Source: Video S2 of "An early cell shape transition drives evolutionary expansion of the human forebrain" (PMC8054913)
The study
The authors grow cerebral organoids from human, gorilla and chimpanzee stem cells and compare early neural progenitor cells, before and around the onset of neurogenesis, between species.

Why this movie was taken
To follow individual living progenitors over a long period in a whole organoid, for comparison with matching movies of the other species. The organoid is from unmodified human H9 embryonic stem cells, with imaging starting on day 3 after neural induction. A Sendai virus makes scattered cells express emGFP (greyscale), which shows whole-cell shape; unlabelled neighbours are dark. Single panel, SiMView light-sheet microscope, one image every 5 min. The clock is hours:minutes, relative to a reference point chosen by the authors, and runs from -00:55 to 27:10. Scale bar 20 µm.

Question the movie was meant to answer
What do the labelled progenitors do over about a day, in shape, position and division, and on what timescale?

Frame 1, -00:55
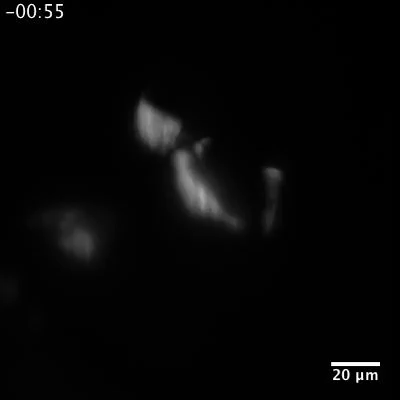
The labelled cells are most likely neural progenitors in the young neuroepithelium of a human organoid. At this stage neuroepithelial cells typically span the tissue from an apical surface, where junctions bind them around a lumen, to a basal surface. In such epithelia the nucleus travels along this axis with the cell cycle (interkinetic nuclear migration): it moves basally in G1, replicates its DNA in S phase, then returns apically in G2 for mitosis. Most divisions before neurogenesis give two progenitors. As neurogenesis nears, the cells become slender radial glia; the study asks whether species differ in that shape change. emGFP fills scattered cells, so shape, soma movement and division can be followed, though neither the nucleus nor the junctions are marked.

The central cell is now elongated, about 40 µm long, with a broad body that narrows into a short process at one end, which suggests interphase and a still-wide neuroepithelial form. A thinner cell or process beside it widens into a foot-like end, possibly an attachment at a tissue surface. The compact body above, roughly 20 µm across, could be a progenitor seen obliquely or two touching cells; nothing shows it is in mitosis. With neither surface visible, apical and basal ends cannot yet be assigned.

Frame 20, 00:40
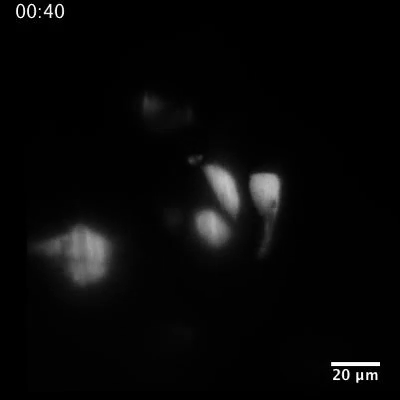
The central progenitor goes through mitosis, and its daughters begin to rebuild their shape. From -00:55 it pulls in both ends and its body shifts about 10 µm toward the end that had the short process, while a thin strand briefly trails from the other. By -00:05 it is ovoid, consistent with mitotic rounding, in which cortical actomyosin tension and osmotic swelling make room for the spindle. Two daughters are distinct by 00:10, so the authors' zero probably marks this division.

Moving toward one end before dividing fits the G2 return of interkinetic migration, making that end probably apical. By 00:40 one daughter has elongated along roughly the mother's old axis, toward the small labelled fragments, perhaps regrowing or reusing a basal process; its sister stays ovoid. This does not show different fates.

The neighbour with the foot-like end now has a broad body there, from soma movement or a shift in focal plane, which also probably explains the fading upper cell.

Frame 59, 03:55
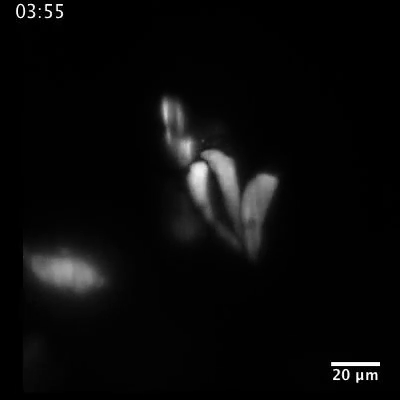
Both daughters rebuild the elongated progenitor form, which weakens any reading of the early asymmetry as a difference in fate. The ovoid sister already tapers toward the neighbour's narrow tip by 01:15, then lengthens most clearly between 01:45 and 02:15. By 03:55 each daughter is about 40 µm long, close to the mother's interphase length, with its bulk at the end near the fragments and a slim process converging on the neighbour's tip. Remodelling actin and microtubules probably drive this, while surface attachments may guide it.

If the convergence marks apical attachments around a small lumen, the later daughter's shift of bulk by roughly 20 µm fits basal soma migration in G1. But the broad ends could instead be apical, with the fragments as luminal debris, so the earlier apical assignment should stay open.

The neighbour's brief thinning at 03:25 and the slender cells appearing beyond the fragments coincide, suggesting a focal-plane change rather than new divisions.

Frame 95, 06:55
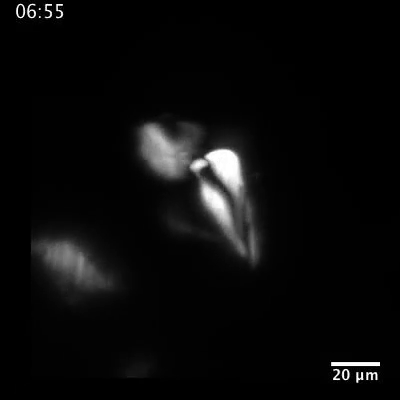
The daughters' somata now move back and forth inside cells that stay anchored, and the two sisters do this at different times. By 04:25 the daughter closer to the neighbour has drawn its bulk away from its broad end, leaving a foot joined by a thin neck; by 05:25 the bulk is back. Its sister does the same between 05:55 and 06:25, its widest part shifting roughly 10 µm, and keeps a small foot and neck at 06:55. The slim processes converge throughout.

A foot that stays put while the soma leaves suggests a basal endfoot held by adhesion. This favours the converging tips as apical, fitting the mother's premitotic shift, though neither surface is marked. The unlabelled nucleus probably sets the bulge. Reversals hours after mitosis, without rounding, suggest motor-driven movement or jostling by crowded neighbours rather than G2 return.

Both daughters brighten, perhaps from accumulating emGFP. The neighbour's repeated thinning and return still suggest focal-plane changes.

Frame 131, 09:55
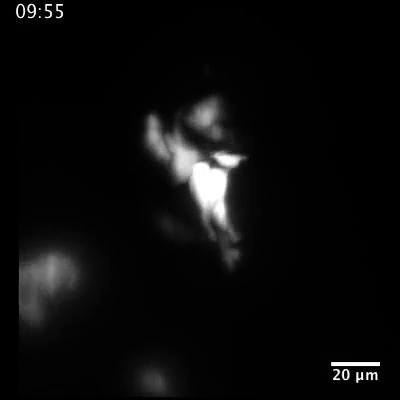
The sisters swap roles, with one soma returning to its foot as the other leaves, which strengthens the picture of somata sliding within anchored cells. The sister that had a small foot at 06:55 has refilled that end by 07:25. Between 07:25 and 07:55 the daughter nearer the neighbour, which made a similar excursion around 04:25, moves its bulk roughly 15-20 µm away. This time it leaves a flattened foot and stays away longer: the foot persists through 09:55, though the soma has moved partway back. A fine neck, seen at 07:55 and 09:25, shows that the foot is still part of the cell.

The foot spreads sideways, as an endfoot on basal matrix would, but no marker confirms that. The somata may be trading space in a crowded epithelium, or being pulled independently by motors.

By 09:55 both bodies look shorter and their converging processes ragged or forked, from remodelling or from tips leaving the plane. Neither cell rounds up. The upper group resolves into several slender cells, probably through focus and drift rather than division.

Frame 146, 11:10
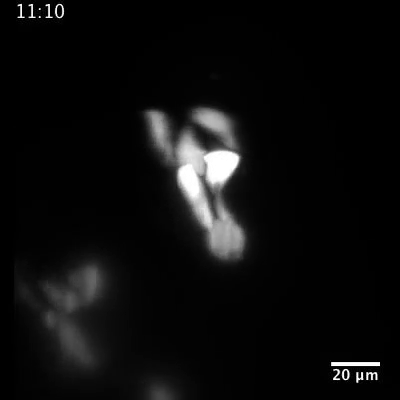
A labelled body, possibly a progenitor rounding for division, takes its place at the converging tips, while the daughter that left the flattened foot brings its soma back to it. The foot stays put until 10:45; by 10:55 the soma has merged with it into a wedge, which at 11:10 is about 15 µm across and trails a fine neck. This return supports an anchored basal endfoot and takes roughly ten minutes at its end, after hours partway. The sister's body briefly shortens at 10:20, then slims again without dividing.

Beside this cell's process, dim emGFP signal spreads between 10:45 and 10:55, and by 11:00, a single five-minute step later, a rounded body about 16 µm wide sits there; it stays through 11:10. Its weaker signal suggests the neighbour, whose tip lay here, so some ragged endings seen at 09:55 may have been its own. Rounding at this end would fit G2 apical migration into mitosis and the apical assignment. The abruptness, however, makes it likely that the cell partly entered the focal plane already rounded, so its arrival was not followed. No separate daughters are visible.

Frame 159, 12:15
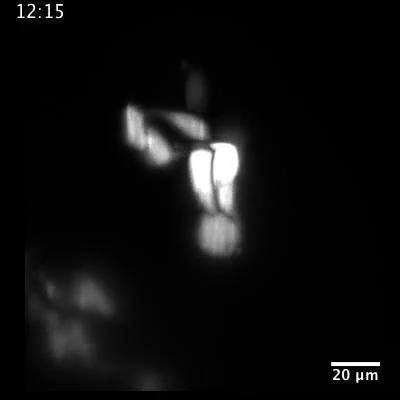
The progenitor at the converging tips stays rounded for more than an hour without dividing, while the two sisters keep redistributing their contents above it. Its body goes from about 15 to 17 µm across and is nearly spherical from 11:55, which fits mitotic rounding under cortical tension. The mother took far less time between rounding and separate daughters, so this cell may be held in early mitosis, or be an interphase soma resting at the probable apical surface. My earlier reading of imminent division remains unproven without a chromatin marker.

The daughter with the flattened foot spreads from its wedge toward the tips between 11:30 and 12:05, keeping its broad end in place, then regathers its bulk there by 12:15. Its sister does the reverse, compacting at its broad end with a thin neck by 11:45, then refilling the neck. These changes take tens of minutes, and the somata end pressed side by side, as crowding would favour. The upper cells' rearrangement may be drift or focus.

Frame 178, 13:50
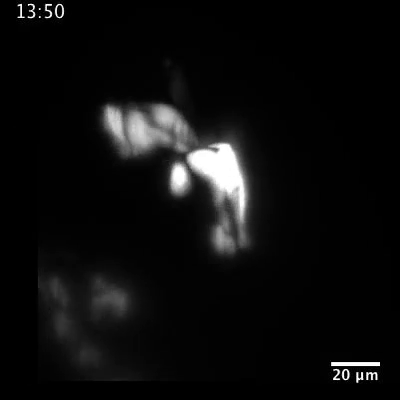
The rounded progenitor finally leaves its spherical state, while the two sisters redistribute their contents again. It stays round until 13:40, about two hours and forty minutes after it appeared, much longer than the mother's rounding and most progenitor mitoses. A delayed mitosis or a resting interphase soma therefore fits better than an ordinary division. Within the next five minutes it loses about half its width, and by 13:50 only a smaller, irregular body remains; the cell may have divided, reshaped or left the plane, but no daughter pair is visible.

The sisters' processes now reach the level where the sphere sat, as expected if all these cells share an apical surface there. One sister gathers its soma basally by 12:30 above a thin process, then leans outward from 13:05. The daughter with the flattened foot fills its length and curves alongside it, perhaps yielding to local crowding.

A compact body, about 8 by 14 µm, appears beside their broad ends at 13:45, in the same step in which the sphere shrinks. It is far brighter than the sphere, so it is probably another cell, or part of a sister, entering the plane rather than the sphere's daughter.

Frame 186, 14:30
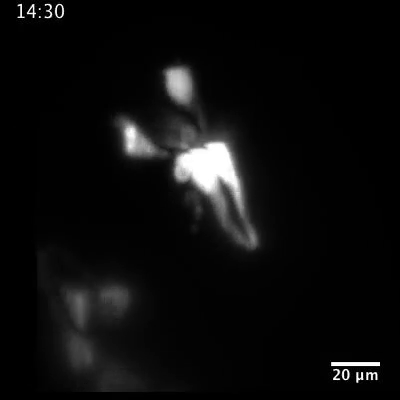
The irregular remnant of the long-rounded progenitor breaks up beside the converging tips, which makes cell death the best explanation for its history. From 14:05 to 14:15 its emGFP separates into several pieces a few µm across, like apoptotic bodies, and by 14:30 only faint specks remain. Caspase-driven blebbing could divide a cell this way, perhaps after a stalled mitosis. My earlier resting-interphase alternative now looks less likely, though no death marker confirms this and a simultaneous focal shift may hide some fragments.

The sisters stay intact, with somata gathered at their broad ends and slim processes meeting at one tip by 14:30, so their probable apical attachment survives the neighbour's loss. The compact bright body briefly lengthens toward the fragments at 13:55, rounds by 14:05, then joins the sisters' outline by 14:25. It is probably a sister's lobe or an adjacent cell; fusion or engulfment is not shown.

The upper cells fade as another brightens, suggesting a changing plane.

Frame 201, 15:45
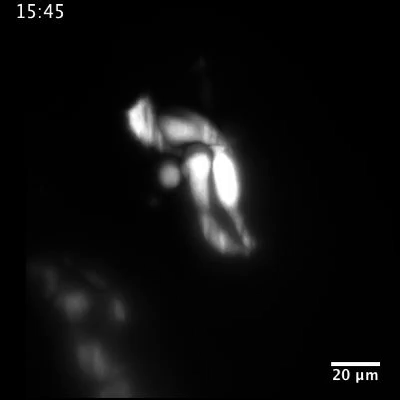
The two sisters reshape mainly in place, with their somata still close to their broad, probably basal ends, and they move out of step rather than together. A cleft opens between them by 15:05. The outer sister then gathers its emGFP into a smooth oval, about 10 by 24 µm, whose centre shifts only about 5 µm toward the converging tips and by 15:45 leaves a small foot on a fine neck. The inner sister does the opposite first: its bright bulk draws up basally and rounds between 15:20 and 15:35, about 43 µm from the tips, and only then stretches again by 15:45, as its process swells near the tip. The retained foot supports continued basal anchorage. Such small, unmatched shifts fit mutual pushing or local cortical contraction better than a shared run toward the apical surface, and neither cell has entered mitosis.

The compact body beside them is irregular and lobed until 15:05, then becomes a separate sphere about 9 µm across that dims by 15:45. This weakens my reading of it as a lasting lobe of a sister; it is probably a shed fragment or a small dying cell, though a focal shift could also dim it. The cell lying across the broad ends brightens, probably by coming into focus.

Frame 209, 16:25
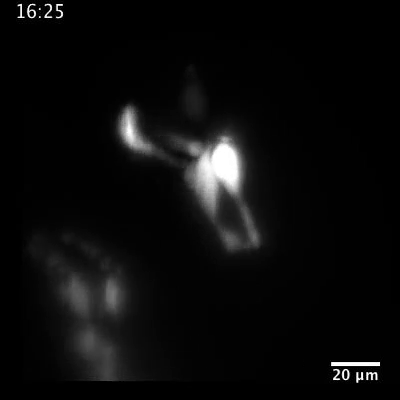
The sisters' somata gather side by side again at the probable basal end while their slim processes stay attached at the other. The inner sister's body becomes a compact oval by 16:00-16:05 while a swelling still sits near its tip; this swelling fades only from about 16:15, as the body lengthens into a dimmer wedge by 16:25. The outer sister shortens from about 24 to 18 µm and shifts a few µm back toward its foot, stretching and thinning the process below. This undoes its small earlier shift, so it was not committed to an apical run into mitosis. Motors, cortical contraction or crowding could each cause it.

The processes now end roughly 10 µm apart along a faint, flat edge rather than at one tip, which suggests neighbouring apical endfeet on a shared surface.

The small sphere disappears between 15:50 and 16:00, as a faint lobe grows more obvious on the inner sister's flank. It may have shifted there, broken down or left the plane; uptake is not shown. The upper cell slims above a long process, though its flickering brightness makes focal change likely.

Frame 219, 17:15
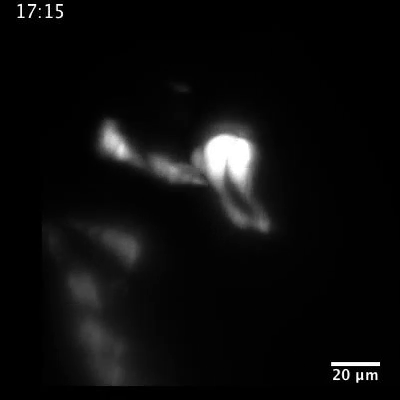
The two sisters now hold their somata level and pressed together at the probable basal end, each drawing out into a slim process toward its apical attachment. The inner sister makes the main move: still a dim wedge at 16:40, it is bright and gathered beside the outer soma by 16:50, and by 17:05 the pair forms two lobes, together about 19 µm wide. Each lobe keeps its own process, so this is not a cell dividing. Both tips remain roughly 10 µm apart, so the attachments hold while the contents shift. The outer soma closes on its small foot, which is no longer distinct by 17:15, again fitting basal anchorage.

Part of the inner sister's sudden move may be a focal change, because the upper cell vanishes over the same ten minutes and the cell beside the sisters swells and thins. The rounded flank lobe travels basally with the inner soma, favouring an attached protrusion over free debris.

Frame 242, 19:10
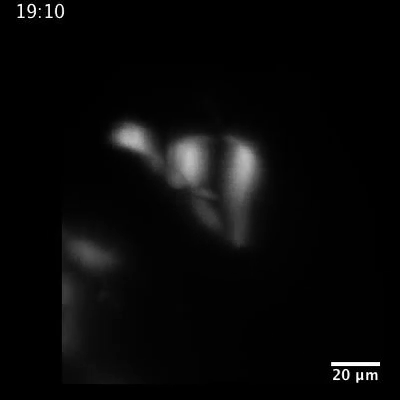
The two sisters separate at their probable basal ends while their apical tips stay within about 10 µm of each other, as expected for cells spreading apart within one epithelium. Their somata are still touching at 17:35. A cleft deepens from 18:15, and by 18:30 a dark gap of several µm lies between them, possibly filled by the soma of an unlabelled neighbour. Their broad ends sit at a common, flattened level, which strengthens the case for a shared basal boundary.

The outer sister compacts basally at 17:35, becomes pear-shaped above a thin process by 18:15, then fills out into a wedge roughly 45 µm long by 18:50. The inner sister keeps its bulk basal. Neither rounds for mitosis. Loss of sharpness from 18:50 exaggerates the outer cell's width, and the dimming need not mean emGFP loss.

The flank lobe stays with the inner soma, again favouring a protrusion. The adjacent cell's middle portion gives way to small bright pieces by 18:15, but a continuous process reappears at 18:50, so beading or focal change is likelier than death.

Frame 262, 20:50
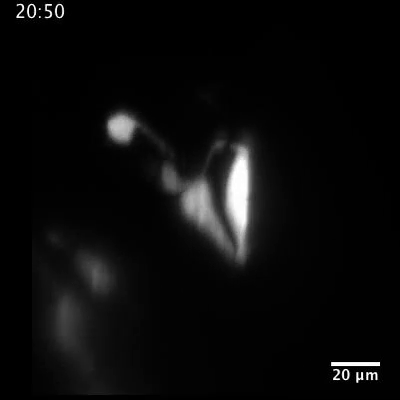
The inner sister moves its soma toward the apical attachment while a thin basal process keeps its foothold. Its broad basal end is still full at 19:25, narrows by 20:15, and by 20:50 its bulk sits about 15 µm below a small foot on a fine strand. About twenty hours after the mother's division, this could be the G2 return of interkinetic migration, but earlier excursions reversed and neither sister rounds. The outer sister turns from a basal wedge into a spindle about 50 µm long, its bulk now mid-cell and both ends held. The two apical tips draw within a few µm, fitting attachments on a small or narrowing shared surface.

The flank lobe stays behind and, by 20:50, lies at the end of the adjacent cell's process, so it may be that cell's swelling rather than the inner sister's protrusion. The adjacent cell rounds to about 12 µm on this thinning process; soma compaction, mitotic rounding and early death all remain possible. Sharper focus from 19:45 contributes to the brightening.

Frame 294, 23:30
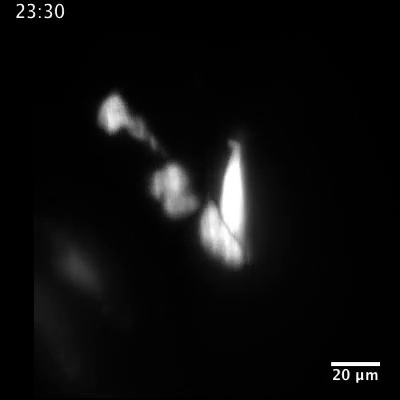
The inner sister gathers its soma at the apical attachment, the best candidate yet for the G2 return of interkinetic migration, about a day after its mother divided. It first reverses basally, its bulk high above a thin apical process at 21:45, then travels about 18 µm apically by 23:30. Its fine basal process spans to the foot until 23:20, is interrupted at 23:25 and is gone at 23:30, as expected if the process is being withdrawn before mitosis, though focus could contribute. The body, nearly 30 µm long, has not rounded, so mitosis is not shown. Meanwhile the outer sister compacts mid-cell at 21:45, then fills basally and finally tapers toward its retained foot, suggesting the two are not synchronised.

The flank lobe grows into a separate soma that probably divides, which rules against my protrusion reading. By 23:10 it is smooth and nearly round, about 14 by 17 µm, and holds that form until 23:20; at 23:25 it cleaves into two lobes, which at 23:30 span about 24 µm. Rounding followed by a sudden split repeats the mother's sequence, but chromatin is unmarked and two overlapping cells could also separate. The upper adjacent cell loses its spherical shape by 21:45 and becomes angular, so its own mitotic rounding now looks unlikely.

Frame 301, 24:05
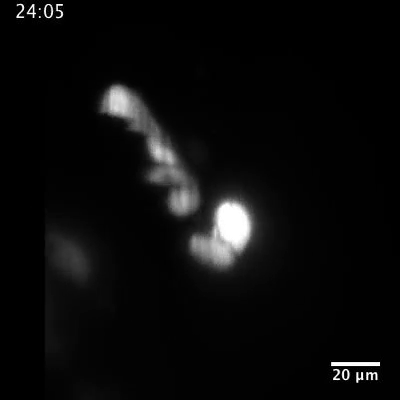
Both sisters now appear to enter mitosis at the probable apical surface, about a day after their mother divided. The inner sister shortens and rounds to about 16 µm by 23:40-23:45, completing the apical approach. From 23:50 it becomes irregular, and by 24:05 it is a flattened, two-lobed body about 18 µm wide. The lobes could be forming daughters, but pressure from its sister or overlap could also shape them, and no clear cleft separates them.

The outer sister loses its broadened basal foot between 23:30 and 23:45, then draws its basal end down more than 15 µm between 23:45 and 23:55. By 24:05 it is a compact oval roughly 15 by 20 µm, as expected from apical G2 migration followed by cortical actomyosin rounding. Human neuroepithelial cells are known to withdraw the basal process in mitosis, whereas radial glia keep it (PMC5290330), so this retraction fits the neuroepithelial stage. My suggestion that the sisters are not synchronised now looks wrong, at least for this step: their cycles, probably near 24 h, seem closely matched.

The two bodies formed from the flank soma draw apart: one stays round, about 10 µm wide, while the other spreads along the upper cell's process. This favours a division there too, although overlapping cells remain possible.

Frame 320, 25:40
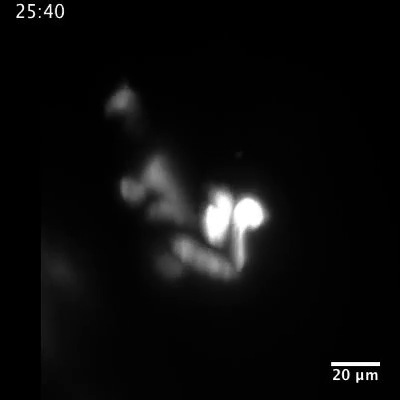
The outer sister completes its division, and its daughters begin to rebuild their shape. A second bright body emerges beside its rounded form at 24:15, and by 24:35 two daughters of similar brightness and size, each about 10-12 µm wide, lie side by side. The mother's daughters were distinct at 00:10, so this branch's cycle took about 24.4 h. A side-by-side split along the probable apical surface could let both daughters keep apical contact, but fate is not shown.

From 25:10 one daughter tapers, and by 25:40 it has a round soma above a slim process about 17 µm long. Its soma moves only a few µm basally, so the process was probably drawn out or regrown. Its sibling stays oval.

The inner sister briefly compacts by 24:20, then from 25:10 stretches into a banded bar more than 25 µm long. This could be two overlapping daughters or one reshaping cell; the fainter body that appears beside it from about 24:15 could be a daughter out of focus but cannot be assigned, so my mitosis reading stays unproven here. Changes among the upper cells largely fit shifting focus.

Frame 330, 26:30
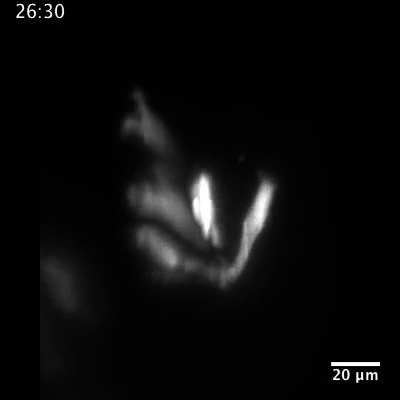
Both daughters of the outer sister rebuild the slender, apically anchored progenitor shape within about two hours of division, on a timescale similar to the first generation. The daughter that already had a process loses its round soma by 26:05, then sends out a pointed basal end at 26:15-26:20. By 26:30 it is a column nearly 50 µm long and under 10 µm wide, so its contents are mostly redistributed lengthwise, and its dimming may largely reflect that thinning. The blunt end could be a new basal foothold.

Its oval sibling tapers by 26:05, then shows a fine strand running to the same apical meeting point and slims to a spindle about 30 µm long. This supports both daughters keeping apical contact after the side-by-side split. Their basal ends fan more than 20 µm apart, as around a small lumen.

The inner sister's bar also draws its bulk away, leaving a faint process to that point, as expected after an apical division. Overlapping daughters remain unresolved. The upper cells' changes are mostly focal.

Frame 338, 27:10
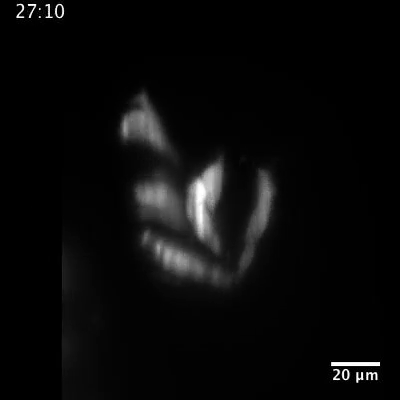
The progenitors end the movie anchored at one probable apical meeting point, their bodies still reshaping about two and a half hours after the outer sister's division. Its column-like daughter gathers its bulk basally into a wedge about 11 µm wide above a thin process by 26:45, then spreads it back along the cell as a narrow curved column by 27:05. The basal end stays at nearly the same level, fitting a foothold with mobile contents.

Its sibling remains a spindle until 26:55, but by 27:05 it has a bright ridge flanked by dimmer sheets, and by 27:10 a pointed basal extension makes it about 40 µm long. Lamella-like protrusions are plausible, but an overlapping cell or focal change may contribute, since the upper cells vanish and return around then.

The inner sister's bar refills along about 40 µm. Similar bands cross other cells, so they are probably imaging stripes and do not support overlapping daughters; its mitosis remains unproven.

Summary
The labelled human progenitors behave as a neuroepithelium renewing itself: cells span the tissue, round to divide, then rebuild an elongated form. The central progenitor, about 40 µm long at -00:55, rounds by -00:05 and has two daughters by 00:10. Each daughter is again about 40 µm long by 03:55, with a slim process running to a shared, probably apical, meeting point. For the next twenty hours their ends mostly stay anchored while their somata slide back and forth, largely out of step (04:25-09:55), with only small shifts around 15:45. A rounded cell at the meeting point persists from about 11:00 to 13:40 and fragments by 14:15, probably dying. The inner sister moves apically by 23:30; the outer withdraws its basal end by 23:55, divides by 24:35, and its daughters elongate by 26:30. The inner sister's division is unproven. A separate soma on the flank rounds at 23:10 and splits at 23:25, probably another division. emGFP marks neither surfaces nor nuclei, so polarity and interkinetic nuclear migration are inferred.

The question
The movie answers this partly. Shape and timing are clearest: rounding and division take about an hour (-00:55 to 00:10; 23:45 to 24:35), and elongation takes roughly two to four hours (00:10 to 03:55; 24:35 to 26:30). One branch gives a complete cycle of about 24.4 h (00:10 to 24:35), assuming its cell was followed correctly through drift and focal changes; human neuroepithelial cells in fetal slices ranged from 23 to 46 h (PMC5290330). Somata shift 10-20 µm within minutes to hours (07:55, 23:30), and the final approach precedes division. The outer sister's loss of its basal process before mitosis is the pattern reported for human neuroepithelium rather than radial glia (PMC5290330). The cells keep broad bodies and slim processes, and the movie shows no lasting change to a slender radial glial form. One lineage in one organoid cannot establish a species difference.

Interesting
1. The sisters' somata reverse repeatedly between divisions while small feet persist (06:55, 09:55). In zebrafish retina most interphase nuclear movement is likewise stochastic and depends on myosin II, with directed runs mainly before mitosis (PMC2791877). I am fairly sure of the reversals here, but not of the cause. Nuclear and basal-matrix labels, with dynein or myosin II inhibition, would test it.

2. A cell stays round for about two hours and forty minutes, then breaks into pieces (11:00-14:30). This may be stalled mitosis ending in apoptosis. Death is likely, the stall uncertain; the cell appears abruptly, so when it rounded is unknown, and phototoxicity or viral stress could contribute. A histone reporter, a live caspase sensor and lower light doses would separate these.

3. The sisters approach the meeting point within about half an hour of each other after a day of mostly unmatched movements (23:30-24:05), so cycle length may be inherited. Confidence is low: this is one pair, and only one division is confirmed. A FUCCI reporter across many sister and non-sister pairs would test it.

